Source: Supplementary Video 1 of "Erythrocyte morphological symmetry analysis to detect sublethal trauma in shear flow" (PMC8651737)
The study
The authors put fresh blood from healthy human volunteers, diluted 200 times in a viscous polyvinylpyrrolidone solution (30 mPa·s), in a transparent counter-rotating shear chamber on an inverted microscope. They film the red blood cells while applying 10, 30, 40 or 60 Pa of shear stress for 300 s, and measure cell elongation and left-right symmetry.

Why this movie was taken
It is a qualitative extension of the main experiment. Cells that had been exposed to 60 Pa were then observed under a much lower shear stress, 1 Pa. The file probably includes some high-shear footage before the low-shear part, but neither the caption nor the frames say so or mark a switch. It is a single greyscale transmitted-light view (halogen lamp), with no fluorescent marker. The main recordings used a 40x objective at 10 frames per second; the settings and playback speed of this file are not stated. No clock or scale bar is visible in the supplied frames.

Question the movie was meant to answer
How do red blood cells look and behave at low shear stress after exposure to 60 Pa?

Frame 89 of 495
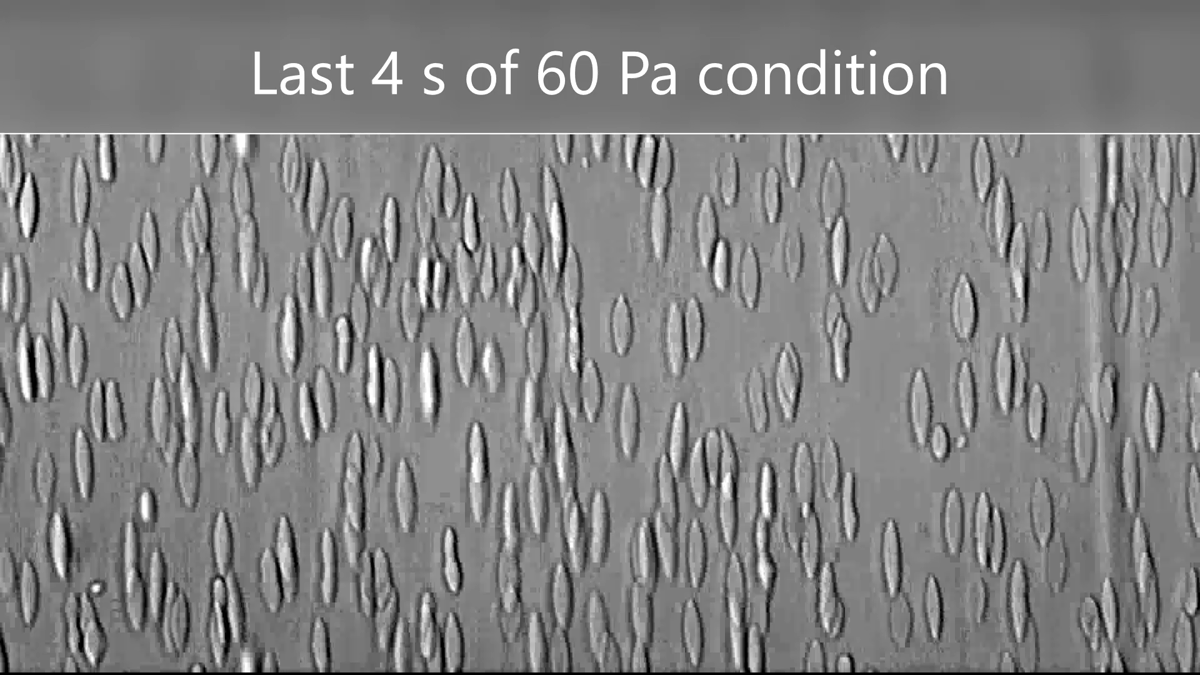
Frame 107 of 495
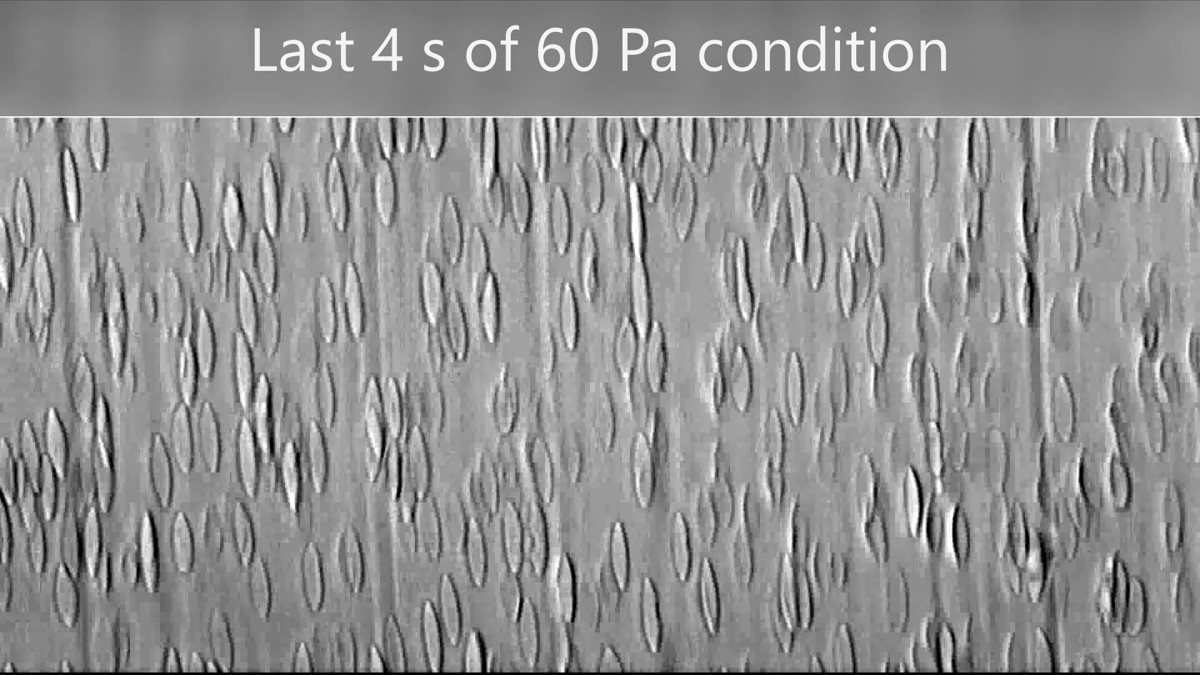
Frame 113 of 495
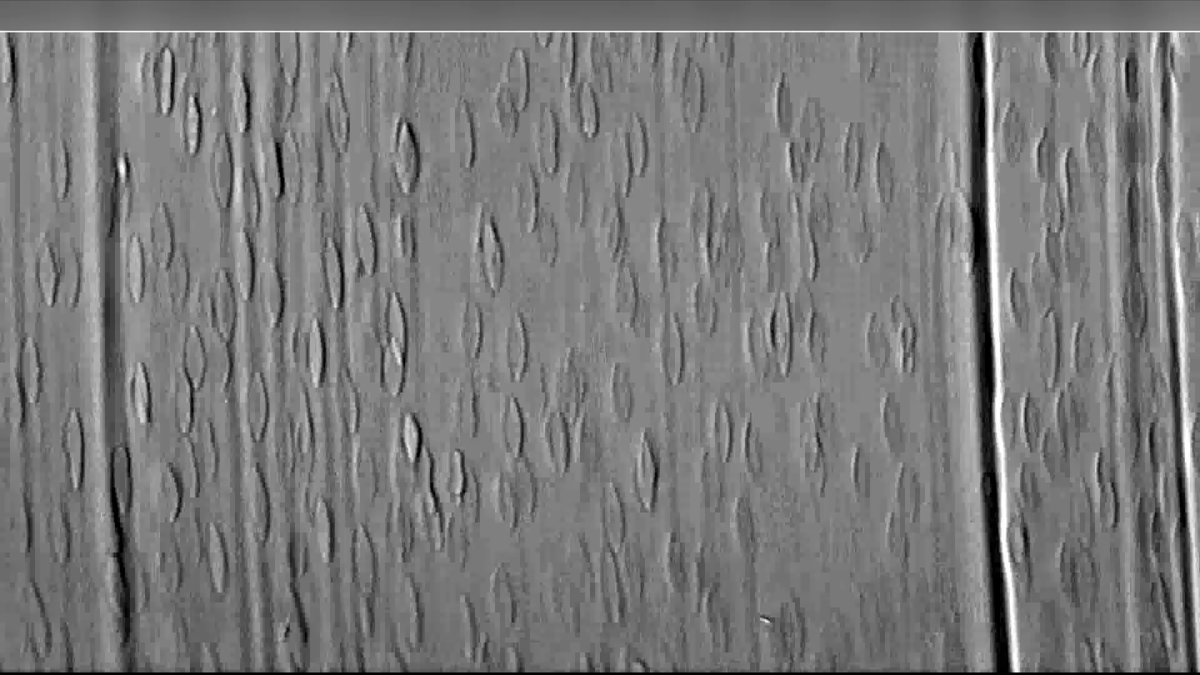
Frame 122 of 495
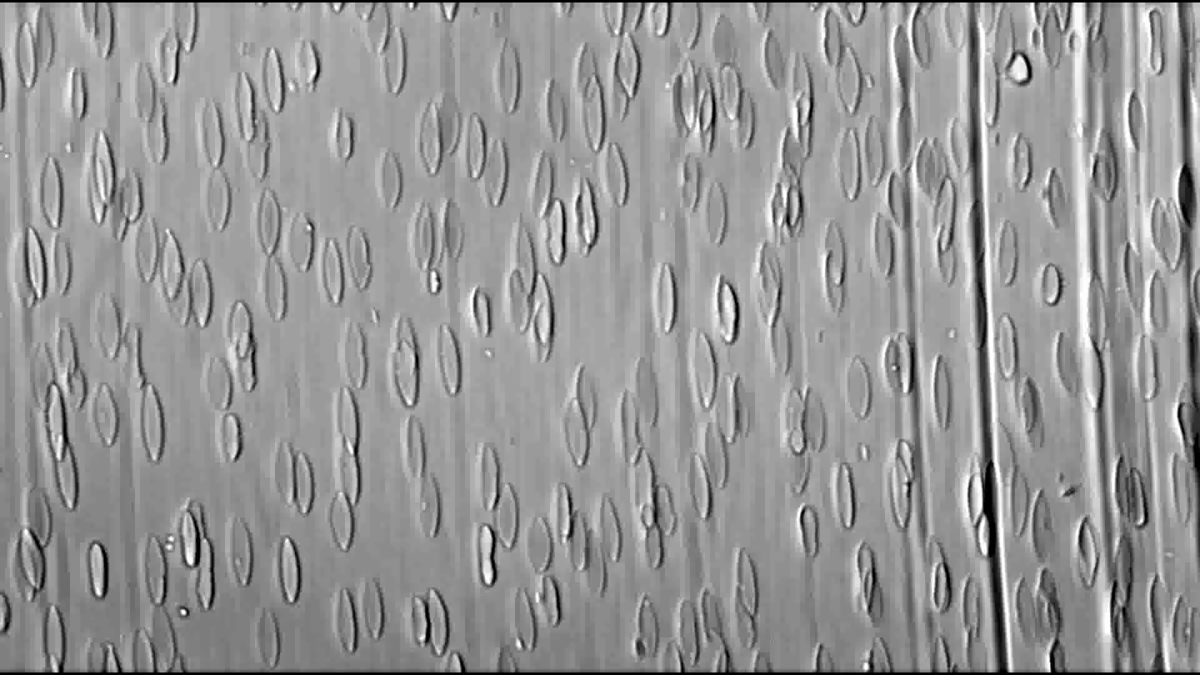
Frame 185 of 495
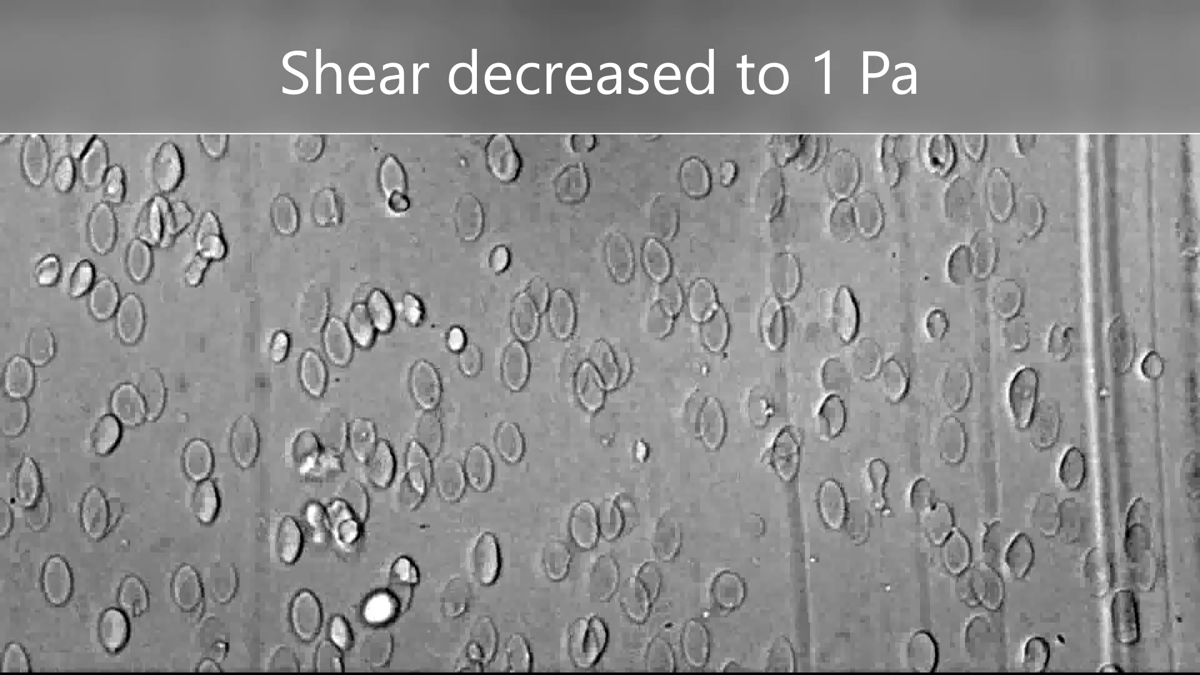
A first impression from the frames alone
Folding and crumpling peak after the recoil, not during it, and then fade. Seen: the first relaxed cells (frame 127) are mostly smooth ovals. By frame 141 many are cupped, bent or crumpled and poorly aligned, fewer are at 155, and most are smooth by 169. Established: the skeleton normally recoils within a fraction of a second. Inference: simple recoil should give the worst shapes first, so something slower is acting. Cells may pass through a weak-flow window in which membrane circulation stops and spare membrane buckles, for example if the rotor briefly undershoots 1 Pa. Alternatively, bilayer and skeleton relax at different rates. Individual cells were not followed.

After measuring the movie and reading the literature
Red cells briefly misalign after shear drops
In one film of one drop from very strong to weak shear, red blood cells lose their common alignment, most of all about half a second after they have shortened, and realign within one to two seconds; many look bent or folded, but a late peak in folding itself was not shown.

The claim that folding peaks after recoil was not confirmed by the test it needs. In a blind count of shuffled patches, 12 of 26 scorable cells were folded in the first two relaxed images and 17 of 30 at frames 134-137, which are indistinguishable; frame 155 gave 7 of 10, and the two late images 8 of 25. Folding is seen, and probably fades, but may be near its maximum from the start. No second movie, gentler drop or rotor record exists to test the cause.

What is confirmed is a transient loss of alignment in this one film. Successive images are about 0.1 s apart. Between one image and the next, long tense cells give way to short, mostly upright ovals, some already creased; a cut in the film at this point cannot be excluded. The share of segmented objects lying more than 30 degrees off the flow axis is 0.03 of 190 under 60 Pa, 0.12 of 33 in the first relaxed image, 0.42 of 59 at frames 137-140 and 0.13 of 125 at 164-176; three settings agree. The objects are often pieces of cell outlines. They lean together, to 18-29 degrees, and return.

The flow is unsteady at the same time. Cells in focus drift sideways by 134 pixels per image at first, pass zero after about a second, then reverse. The spread of speeds among them is 17 pixels at first against 28-33 later, as weak shear would give. Several measurements go against a simple link. Restricting the area leaves the direction but most intervals overlap. Misalignment is greatest after the spread has recovered. Drift is largest when lean is only 7 degrees, and the later reversed drift occurs with cells mostly aligned. The first reader's weak-flow idea is thus possible, not shown. Folded and smooth cells were matched in one moving layer, which argues against focus alone.

I infer from textbook scales that folds can outlast recoil because bending unfolds a cell slowly in this viscous medium; slow bilayer-skeleton relaxation is neither needed nor tested.

The paper notes tumbling, blebbing and aggregates at 1 Pa but no time course; Figures 2-5 show only 10-60 Pa, and Figure 1, the method scheme, was not opened. The nearest paper opened, PMC8303182, already reports folding after high stress that recovers within 2.4 s. What remains new is one time course of misalignment after one drop.

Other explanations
1. Ordinary slow unfolding: folding is near maximal from the first relaxed image and only alignment worsens later (about 30%). For: blind count 12/26 in the first two images against 17/30 at 134-137. Against: image pairs 128 to 131 include an oval that becomes a hook, a few cells only; it does not by itself explain the coherent lean.
2. Tumbling or reorientation rather than folding, as the authors say (about 12%). For: orientation is the only robust signal. Against: hooks, creases and half-moons are visible.
3. Slow bilayer-skeleton relaxation or damage after 60 Pa (about 8%). Nothing here tests it.
4. Focus/depth change or a cut at the switch (about 5%). Against depth: folded and smooth cells are matched in the same moving layer at 128-143 (a handful of cells). A cut cannot be excluded: 122 to 125 has no matching peak, so the true delay since the drop is unknown, although motion from 125 onward is continuous.

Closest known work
Nearest: PMC8303182 (opened): red cells leaving an obstacle array after 2.2-25 Pa peak stress are folded or bent and recover; 95% are normal within 0.03-2.4 s and highly folded shapes go in a few seconds. Same: reversible folding after high shear with second-scale recovery. Different: low-viscosity medium, post collisions, stopped flow, folds already present on exit. PMC8767062 (opened): in viscous medium healthy cells flip-flop or roll below ~0.15 Pa and tank-tread above; a weak-flow interval could therefore misalign them; steady rising shear, no drop. PMC8651737 (source, opened): low-shear tumbling, no time course. Left as new: only the time course of misalignment after one drop from 60 Pa in a counter-rotating chamber. Ten searches of the open subset (33 among them) found nothing closer; older work on vesicle wrinkling and red-cell shape memory is recalled only and was not checked.

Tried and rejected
First segmentation threshold picked up background and was discarded. Outline solidity failed as a folding score. Blind count did not show a delayed folding peak. Matching within +-100 px failed at 134-143 because cells move farther; wide whole-frame correlation replaced it. An exponential fit of the sideways drift gave 0.92 s with a large negative offset, poorly constrained and not used. A weaker second correlation peak (dy about +90 to +150, dx 4-6) could be scratches, plate debris or another layer and was not interpreted. Tracks through the fold were too few (one three-image track starting at 131), so only image pairs were used.

